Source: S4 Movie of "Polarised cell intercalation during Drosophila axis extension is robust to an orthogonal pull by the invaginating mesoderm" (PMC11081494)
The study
The authors film gastrulating Drosophila embryos, wild type and twist mutant, and track cells and Myosin II to test whether mesoderm invagination affects extension of the neighbouring ectoderm (germband extension, GBE). twist is needed for normal mesoderm invagination.

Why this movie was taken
It is an example of how cell types were assigned in a twist homozygous embryo (twi201118_1), so that only ectoderm was analysed. Grey: Myosin II (GFP-tagged regulatory light chain, sqhGFP knock-in), spinning-disc confocal, maximum intensity projection, before normalisation. Symbols mark tracked cells: cyan, mesoderm/mesectoderm; magenta, ectodermal germband. Unmarked cells were poorly tracked and excluded. Single panel, ventral/ventrolateral view of the central embryo; anterior is left in the paper's figures, not stated for this movie. Frames are 30 s apart; the printed clock runs from -14 min 30 s to +30 min, with zero at the start of GBE. Imaged at about 20.5 °C. No scale bar.

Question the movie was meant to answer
Which cells belong to each tissue, and how do their positions and the Myosin II signal change over time in this mutant?

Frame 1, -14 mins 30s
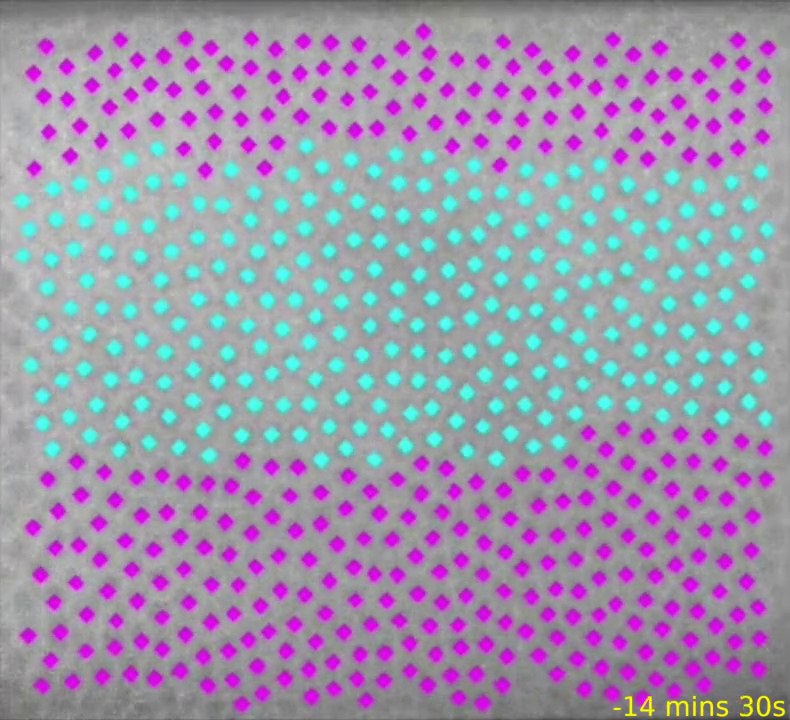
The embryo is a single-layered epithelium at the end of cellularisation or just after it, and the tissue is still mechanically quiet. The mesoderm and mesectoderm form a ventral band roughly a dozen cells across, flanked by ectodermal germband, with more ectoderm in view on one side. Cells are fairly evenly spaced in both tissues, with no furrow or crowding at the midline. Myosin II is diffuse, with no clear apical patches or bright junctions, so little contractile actomyosin has assembled in the imaged layer. The tissue labels were presumably assigned from later behaviour and traced back, because nothing in the Myosin II signal separates the two tissues yet.

In wild type, Twist and Snail drive pulsed apical Myosin II in the mesoderm, which constricts and invaginates, pulling the ectoderm ventrally. Ectodermal cells then enrich Myosin II at junctions between anterior and posterior neighbours and intercalate, while posterior midgut invagination pulls from behind, and the germband lengthens.

Without twist, mesodermal apical constriction is known to be weak and poorly sustained. The mutant therefore tests whether the ectoderm needs that ventral pull to polarise Myosin II and extend. The things to follow are whether the ventral band stays on the surface, and when junctional Myosin II appears.

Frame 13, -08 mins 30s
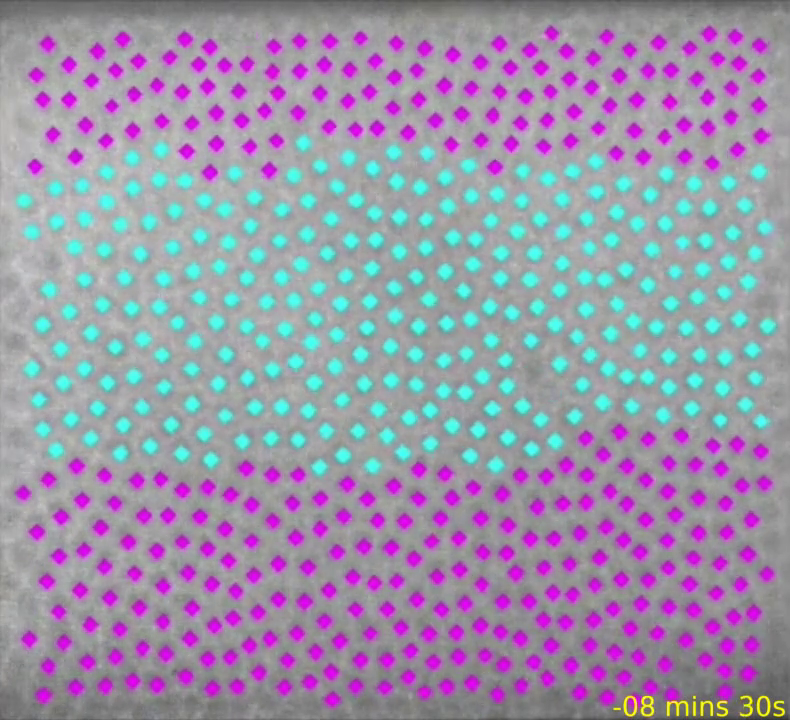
The ventral band has not begun to invaginate. Over six minutes its cells keep their neighbours and their place on the surface, and the two ectoderm boundaries do not approach each other. If anything, the mesoderm/mesectoderm band becomes about 1–2% wider dorsoventrally, as its border with the larger ectodermal region edges outward. The ectoderm also stretches by one or two percent dorsoventrally, so this small drift is more like relaxation of the whole sheet, or a slight shift of the embryo, than a mesodermal response, and it is opposite to what constriction would produce.

Myosin II remains diffuse, with at most a faint cell-scale mottling and no apical patches or continuous junctional lines. Actomyosin is probably not yet organised strongly enough to reshape cells in either tissue. In the wild-type embryo filmed for comparison, mesodermal Myosin II is already bright and cells already crowd the midline at this clock time. The quiet midline therefore fits lost Twist activity, though later frames must show whether constriction is absent or only delayed. The ectoderm has so far received no visible ventral pull. The few missing marks within the band look like tracking gaps rather than cells leaving the surface.

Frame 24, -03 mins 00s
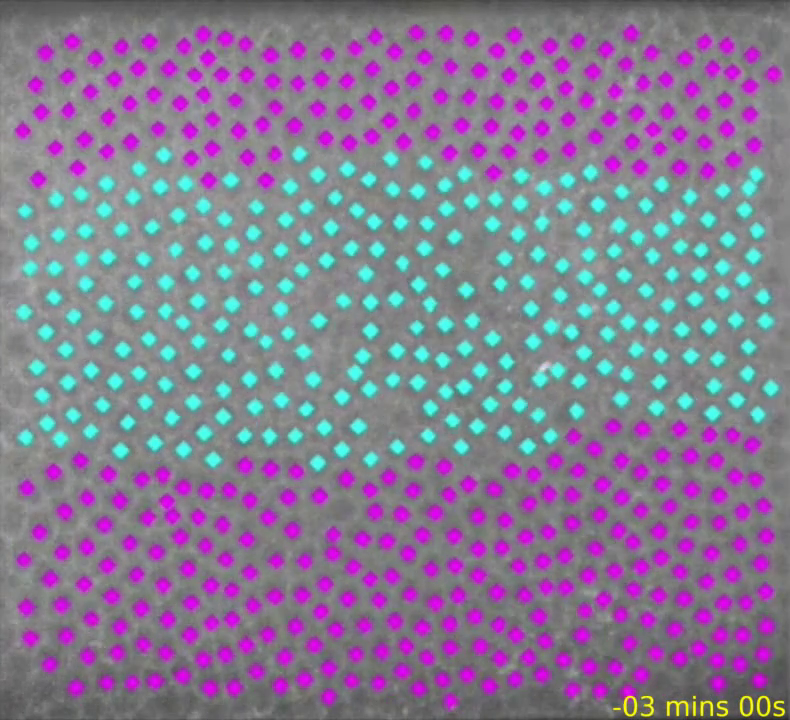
The ventral band stays on the surface but begins to narrow slightly. Ectoderm on both sides edges toward the midline, more from the smaller region, and the band loses about 5% of its width gradually over five and a half minutes. This reverses the small widening noted earlier and is much too little for invagination: no furrow forms, and marked cells are not swept inward. Weak residual mesoderm contraction could pull the borders in, but so could early cell flow or slight embryo rotation.

Cell spacing within the band becomes less even, with small clusters beside unmarked gaps, some filled by dim patches of low Myosin II. These could be cells stretched by uncoordinated contraction of neighbours, though lost tracking alone would also leave gaps.

The diffuse Myosin II signal falls by about a sixth, equally in both tissues. Faint outlines show up mainly because this haze thins, since their own contrast hardly grows, so there is little cortical assembly yet. The haze could thin because Myosin II leaves the cytoplasm or because of illumination; the equal fall argues against a mesoderm-specific change. Scattered bright specks include one bright focus in the band, but no sustained apical patches or consistently oriented junctional lines are visible.

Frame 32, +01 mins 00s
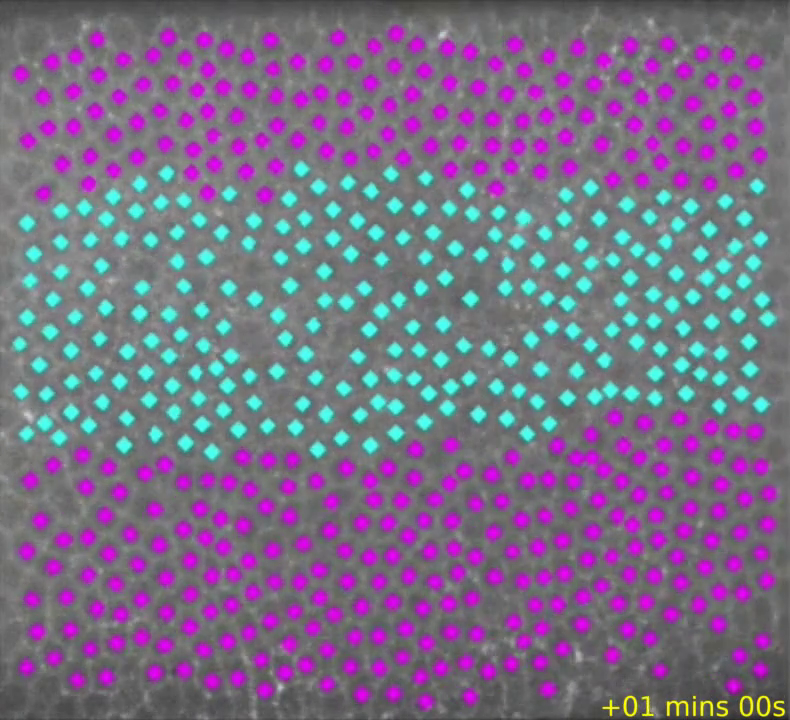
The ventral band is now narrowing faster but still does not invaginate. It loses roughly another 8–9% of its dorsoventral width in four minutes, over twice the previous rate. Both borders move inward, so embryo rotation alone cannot explain it. Cells near the borders hardly shift along the anterior–posterior axis, so the band is not yet visibly converging and extending, although the clock has passed the start of GBE. More likely the band is contracting weakly or dipping slightly, and the ectoderm follows; ectoderm pushing inward is also possible. The ventral pull is therefore reduced, perhaps not absent.

Spacing within the band grows more uneven, with clustered cells beside wide, dim ones, which fits patchy contraction. Some marker gaps fill again, so those were lost tracks.

Myosin II now outlines many ectodermal cells, indicating cortical assembly, with brighter specks toward the lateral edges. No clear junctional orientation is visible. The earlier bright focus in the band faded within about 90 seconds, too brief for sustained constriction.

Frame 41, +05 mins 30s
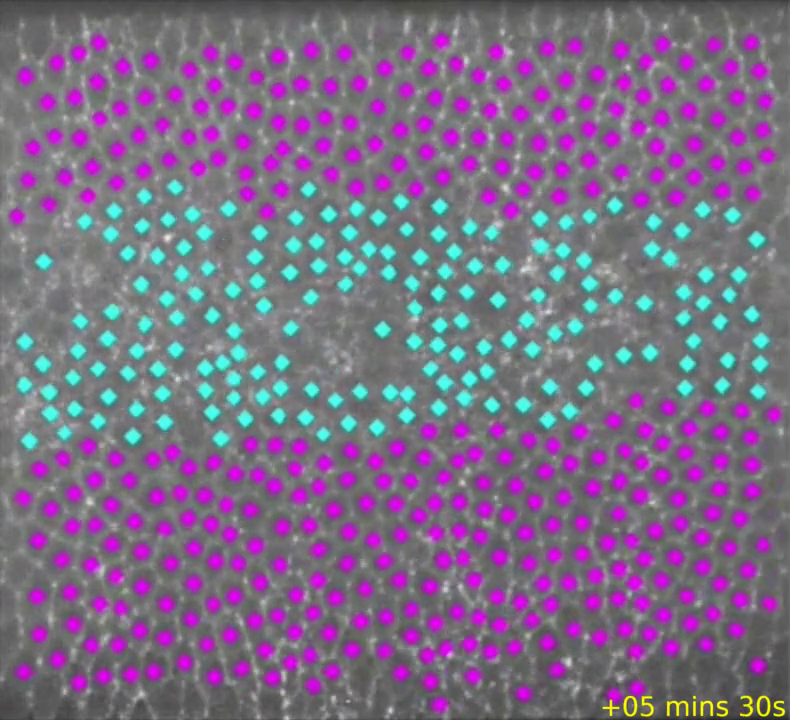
The germband is beginning to extend, while the ventral band contracts in patches without forming a furrow. Over four and a half minutes the band narrows by roughly another tenth, with both ectodermal borders moving ventrally. Border cells also spread along the anterior–posterior axis by about 3–5%, so convergence is now coupled to some lengthening.

In the ectoderm, Myosin II sharpens into junctional lines, many running dorsoventrally. This fits the enrichment at anterior–posterior neighbour contacts that drives intercalation. Oblique views of side membranes may exaggerate it at the lateral edges, but it also appears nearer the band. Polarity is therefore emerging without mesoderm invagination.

Within the band, Myosin II instead gathers into speckled clusters from about +3.5 min, some persisting beside wide, dim cells. Contracting cells probably stretch weaker neighbours, so tension is poorly coordinated. Marker gaps widen, but some contain Myosin II-rich surface, so missing marks do not mean internalised cells. Residual ventral pull and ectodermal convergence could both narrow the band.

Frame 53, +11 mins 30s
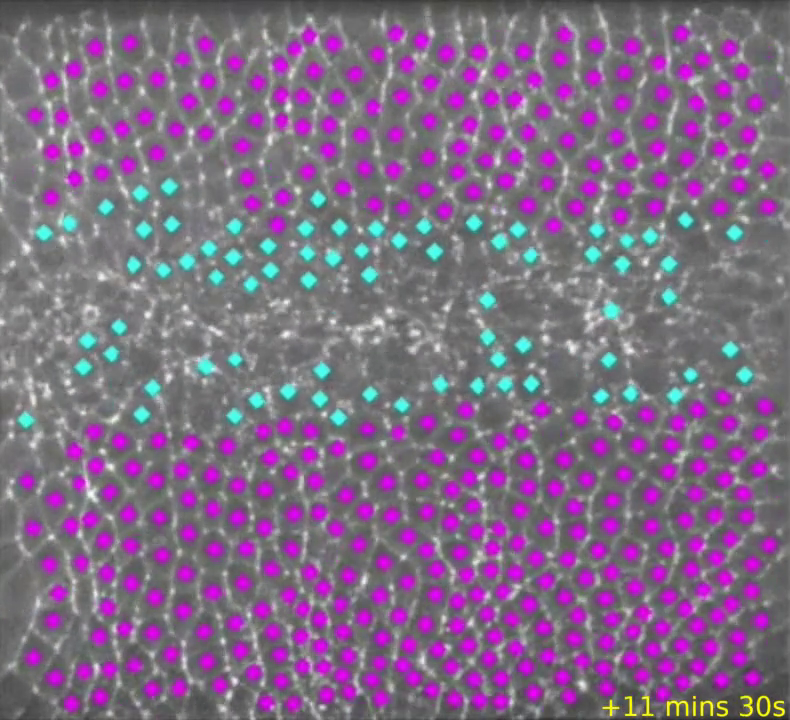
The germband is now extending strongly, although the ventral mesoderm has not invaginated. Border ectoderm cells spread along the anterior–posterior axis by about 13–18% in six minutes, and the rate is still rising, from about 2% to more than 3% per minute. The ventral band narrows unevenly, by about 15% in mid-field, 8% near the faster-moving end and little near the other. Narrowing outpaced lengthening earlier; now lengthening matches or exceeds it, so the band is converging and extending rather than shrinking into a furrow. One end moves away much faster than the other, as expected if that end is posterior and is pulled by the midgut; stretching from that source is known to persist in twist mutants (PMC4636290), though intercalation also contributes.

In the ectoderm, Myosin II has joined into dorsoventral cables spanning several cells. They are clearest laterally in the larger region and across the smaller region; in the rows beside the band in the larger region the orientation is still weak. Planar polarity has therefore strengthened without full mesoderm invagination, with ventral rows apparently lagging lateral ones, although oblique views of lateral membranes could exaggerate the difference.

The band's Myosin II forms clusters and meshwork between wide, dim cells, some stretched along the anterior–posterior axis. Contractility persists but remains uncoordinated. More than half the band's remaining marks have gone, mostly near the midline, where Myosin II-rich surface is still visible; irregular cell shapes probably defeat tracking.

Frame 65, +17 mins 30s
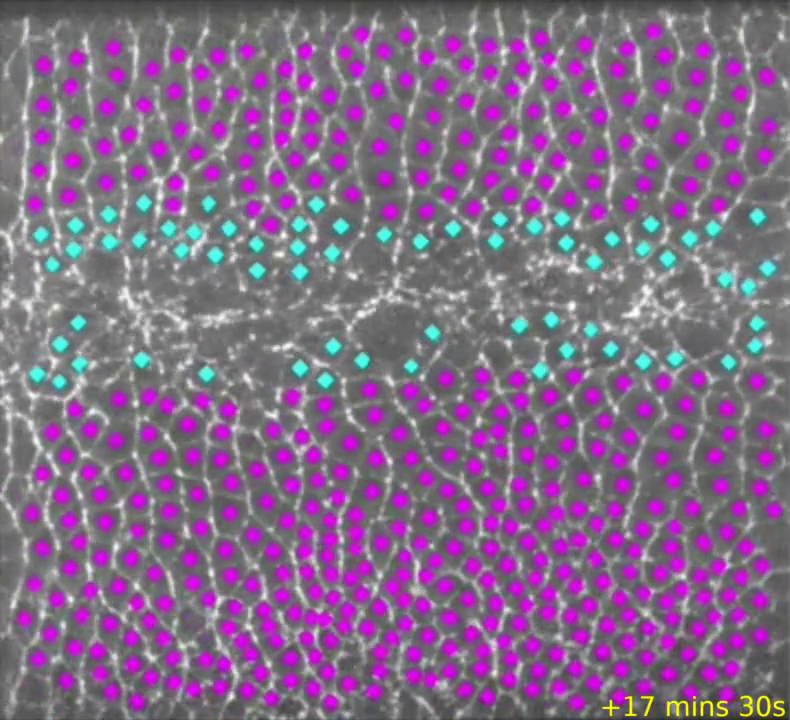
Extension passes its fastest phase, and the mesoderm still has not invaginated. Ectodermal cells move apart along the anterior–posterior axis by about 18% over six minutes, as much as before, but the rate peaks at over 3% per minute early in this interval and then eases to between 2 and 3%. The ventral band narrows by roughly 15–20%, so convergence and extension stay nearly balanced. Most of the inward movement comes from the larger ectodermal region. The opposite border moves little except near the slower end, so slight embryo rolling probably adds to true convergence.

Ectodermal Myosin II cables become sharper and more continuous, some flanking columns of cells narrow along the anterior–posterior axis. Polarity also strengthens in the rows next to the band in the larger region, catching up with the lateral rows. Crowded columns recur at matching levels on both sides of the band, suggesting cables follow segmentally repeated stripes. Planar polarity therefore develops further without invagination.

In the band, Myosin II clusters link into strands between large, dim cells. Some strands run along the anterior–posterior axis, but the meshwork as a whole has no clear orientation yet. Some dim cells look rounder; stretching by neighbours is likely, though mitotic rounding is possible and no division is seen. Remaining marks mostly hug the borders, probably including mesectoderm.

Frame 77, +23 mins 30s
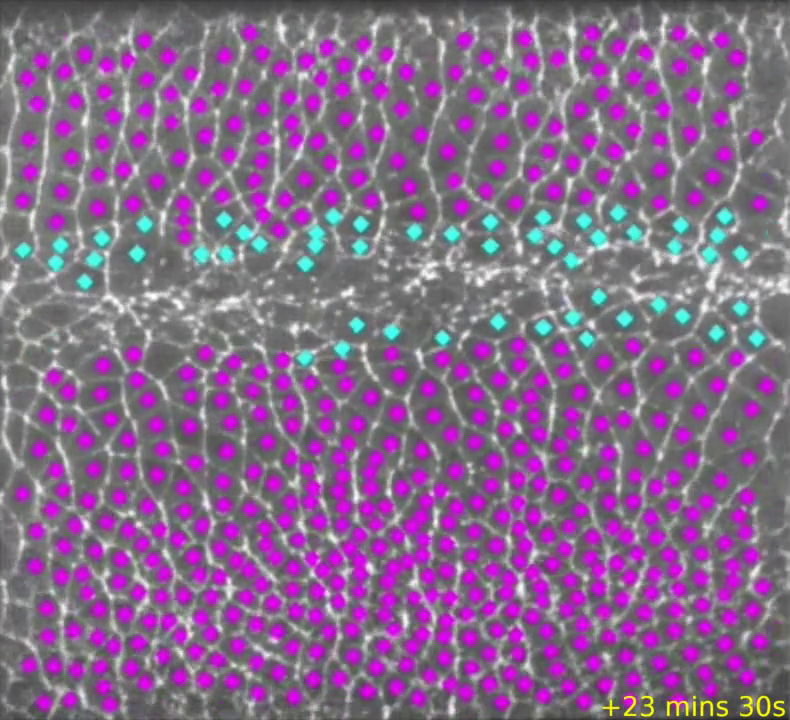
Convergence and extension continue at a slower pace than before, still without mesoderm invagination. Border cells separate along the anterior–posterior axis by about another 15%, the rate easing from between 2 and 3% to below 2% per minute. The ventral band narrows by about 10–13% near its faster-moving end and roughly 30% near the other, so area is less evenly conserved. The larger ectodermal region again makes most of the inward movement, so rolling probably still adds to it.

Ectodermal Myosin II cables persist on both sides and are as strongly dorsoventral as before, or more so beside the band. In the larger region, cables at the two ends lean apart toward the midline. This fits a modest difference in this interval, with ventral ectoderm spreading by about 16% and lateral ectoderm by about 13%, although surface curvature could exaggerate the lean.

Mesodermal Myosin II gathers into a narrower, speckled strip along the midline, and its strands now show a weak net orientation along the anterior–posterior axis, probably compressed and aligned by tissue flow. Near the slower end, most marks along one border disappear, yet polygonal cells outlined by Myosin II remain there. These cells are still on the surface; only their tracks are lost.

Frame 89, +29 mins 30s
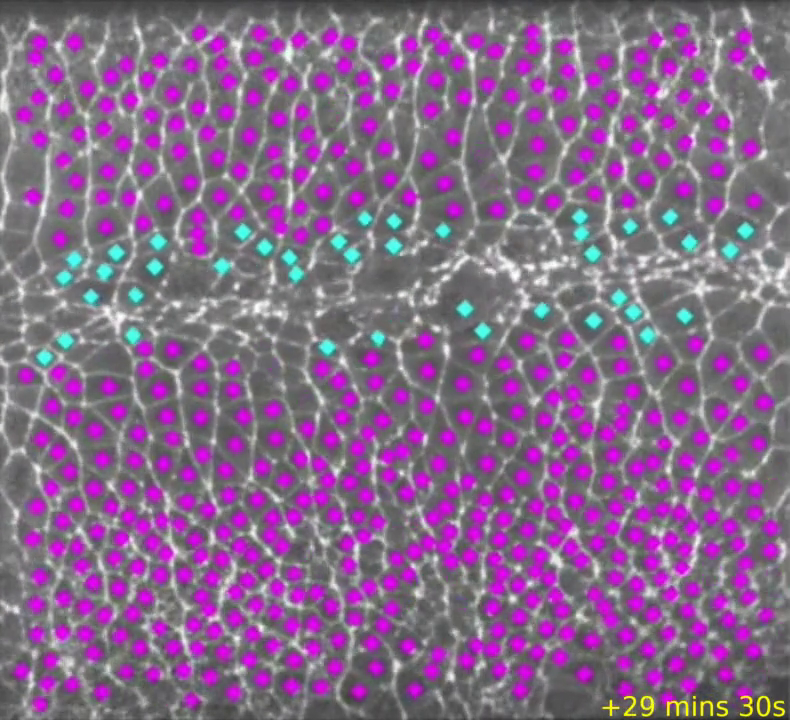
Germband extension is slowing further, although the mesoderm still covers the ventral surface. Border ectoderm cells separate by only about 8–10% along the anterior–posterior axis, against about 15% in the previous interval. The band narrows by roughly 15–18% near the slower end but hardly at all elsewhere. The smaller ectodermal region now supplies most of that local movement, so steady rolling of the embryo no longer explains the asymmetry.

Ectodermal Myosin II cables persist and are at most slightly less strongly oriented, so slowing does not reflect collapse of planar polarity; perhaps less intercalation remains or the posterior pull is weakening.

Mesodermal Myosin II is drawn into thinner strands, some converging on star-like vertices that are probably local points of tension. Mesectoderm-like border cells become clearly polygonal. One large, dim midline cell, outlined by a Myosin II arc, stays rounded and undivided for at least five minutes, which fits a stretched cell at least as well as one entering mitosis. An unmarked patch of dim cells opens in lateral ectoderm. Mitotic rounding is plausible there at this stage, but no division is resolved, and lost tracking could contribute.

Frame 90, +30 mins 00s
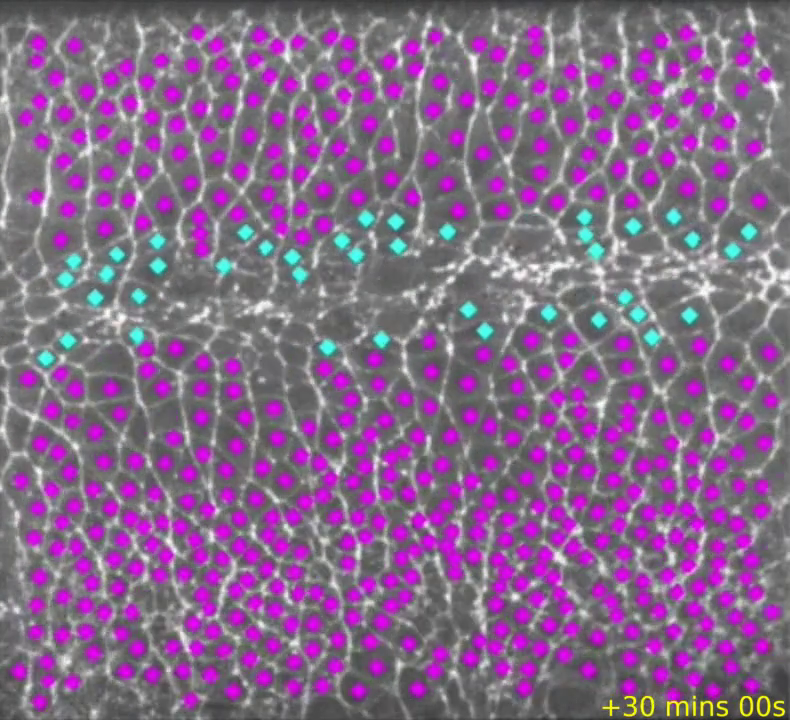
Over this last 30 s the germband keeps extending at the slower rate reached in the previous interval. Ectodermal cells near the faster-moving end shift along the anterior–posterior axis while those near the other end hardly move, a separation of about 1%. The mesoderm/mesectoderm band does not measurably narrow. In the larger ectodermal region, lateral cells near the faster end creep toward the midline while cells at the band's border do not, hinting at convergence within the ectoderm rather than pulling by the mesoderm, though the shift is close to tracking noise.

Myosin II organisation is unchanged: dorsoventral cables persist on both sides, and the uneven midline meshwork remains on the surface. The large, dim midline cell is intact, with no division visible.

By the end, the mesoderm has narrowed and elongated with the germband but never formed an invaginating furrow. Ectodermal polarity and extension therefore do not require full invagination. The ectoderm here has lengthened about 1.8-fold since the start of GBE, no less than the roughly 1.7-fold of the wild-type embryo filmed for comparison, though one embryo of each cannot show whether the mutant is quantitatively normal.

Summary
This epithelium converts Myosin II tension into tissue shape in two ways: the mesoderm normally contracts apically and folds inward, while ectodermal germband cells load Myosin II onto junctions and intercalate. Without Twist, the two uncouple. From -14.5 to about -8 min, Myosin II stays diffuse and the ventral band keeps its place. Between -8 and +1 min, the diffuse signal thins in both tissues, faint cortical Myosin II becomes visible and the band begins to narrow, with no furrow. By +5.5 min, dorsoventral junctional lines form in the ectoderm while mesodermal Myosin II gathers in patches beside wide, dim cells. By +11.5 min, the lines have become multicellular cables, clearest away from the band in the larger region, and strengthen beside it by +17.5 min. Germband lengthening accelerates to over 3% per minute around +11 to +14 min, then slows progressively to about 1.5% per minute by +30 min, although the cables persist. Ectodermal intercalation and posterior midgut pull probably drive this, although neither is directly visible. The band narrows to about half its starting width or slightly less, its remaining Myosin II drawn into a midline meshwork.

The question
The movie answers partly. Mesoderm/mesectoderm forms the ventral band and ectodermal germband flanks it, clearest at -14.5 and -3 min. Both borders then approach the midline as the ectoderm spreads along the anterior–posterior axis (+5.5 to +30 min). Ectodermal Myosin II changes from diffuse to dorsoventral cables, whereas mesodermal Myosin II forms clusters, then strands. By +11.5 min many mesodermal marks are missing, but Myosin II-rich surface remains there, and the membrane channel of this embryo also shows unmarked cells there, so mark loss does not measure internalisation. In the wild-type embryo filmed for comparison, mesodermal Myosin II is already intense by -8.5 min and a closing midline furrow is visible at +8 min; neither happens here. From zero to +30 min the ectoderm lengthens about 1.8-fold here and 1.7-fold in that wild type, so extension is not obviously impaired, but one embryo of each cannot establish normality. Mesoderm and mesectoderm share one label, so their boundary stays unresolved, and a maximum projection could hide shallow folding.

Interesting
1. The mesoderm may lose some surface area. Its narrowing exceeds its lengthening overall, leaving roughly 70–85% of its starting area. Residual contraction, shallow folding or individual cell ingression could explain this. Confidence is low to moderate, because border tracking, embryo rolling and projection affect the estimate. Cross-sections with a membrane marker would test it.

2. Mesodermal Myosin II persists and becomes weakly aligned along the anterior–posterior axis, with a net orientation only from about +20 min, well after extension is under way. The order fits germband stretch aligning a residual, possibly Snail-dependent, network, but does not prove it. Laser cuts would measure its tension; blocking extension and filming *twist snail* double mutants would separate these causes.

3. Ventral ectoderm cells look larger than lateral cells in the larger ectodermal region. The spacing of marks suggests lateral cells have about 15% less area at the start but 25–30% less from +11.5 min onward. Yet ventral and lateral ectoderm end with nearly equal anterior–posterior lengthening, so the grading is probably in dorsoventral narrowing or cell area rather than in extension. Confidence is low to moderate, since curvature and rolling distort lateral cells. Curvature-corrected cell areas and strain rates, compared with wild type, would test it.

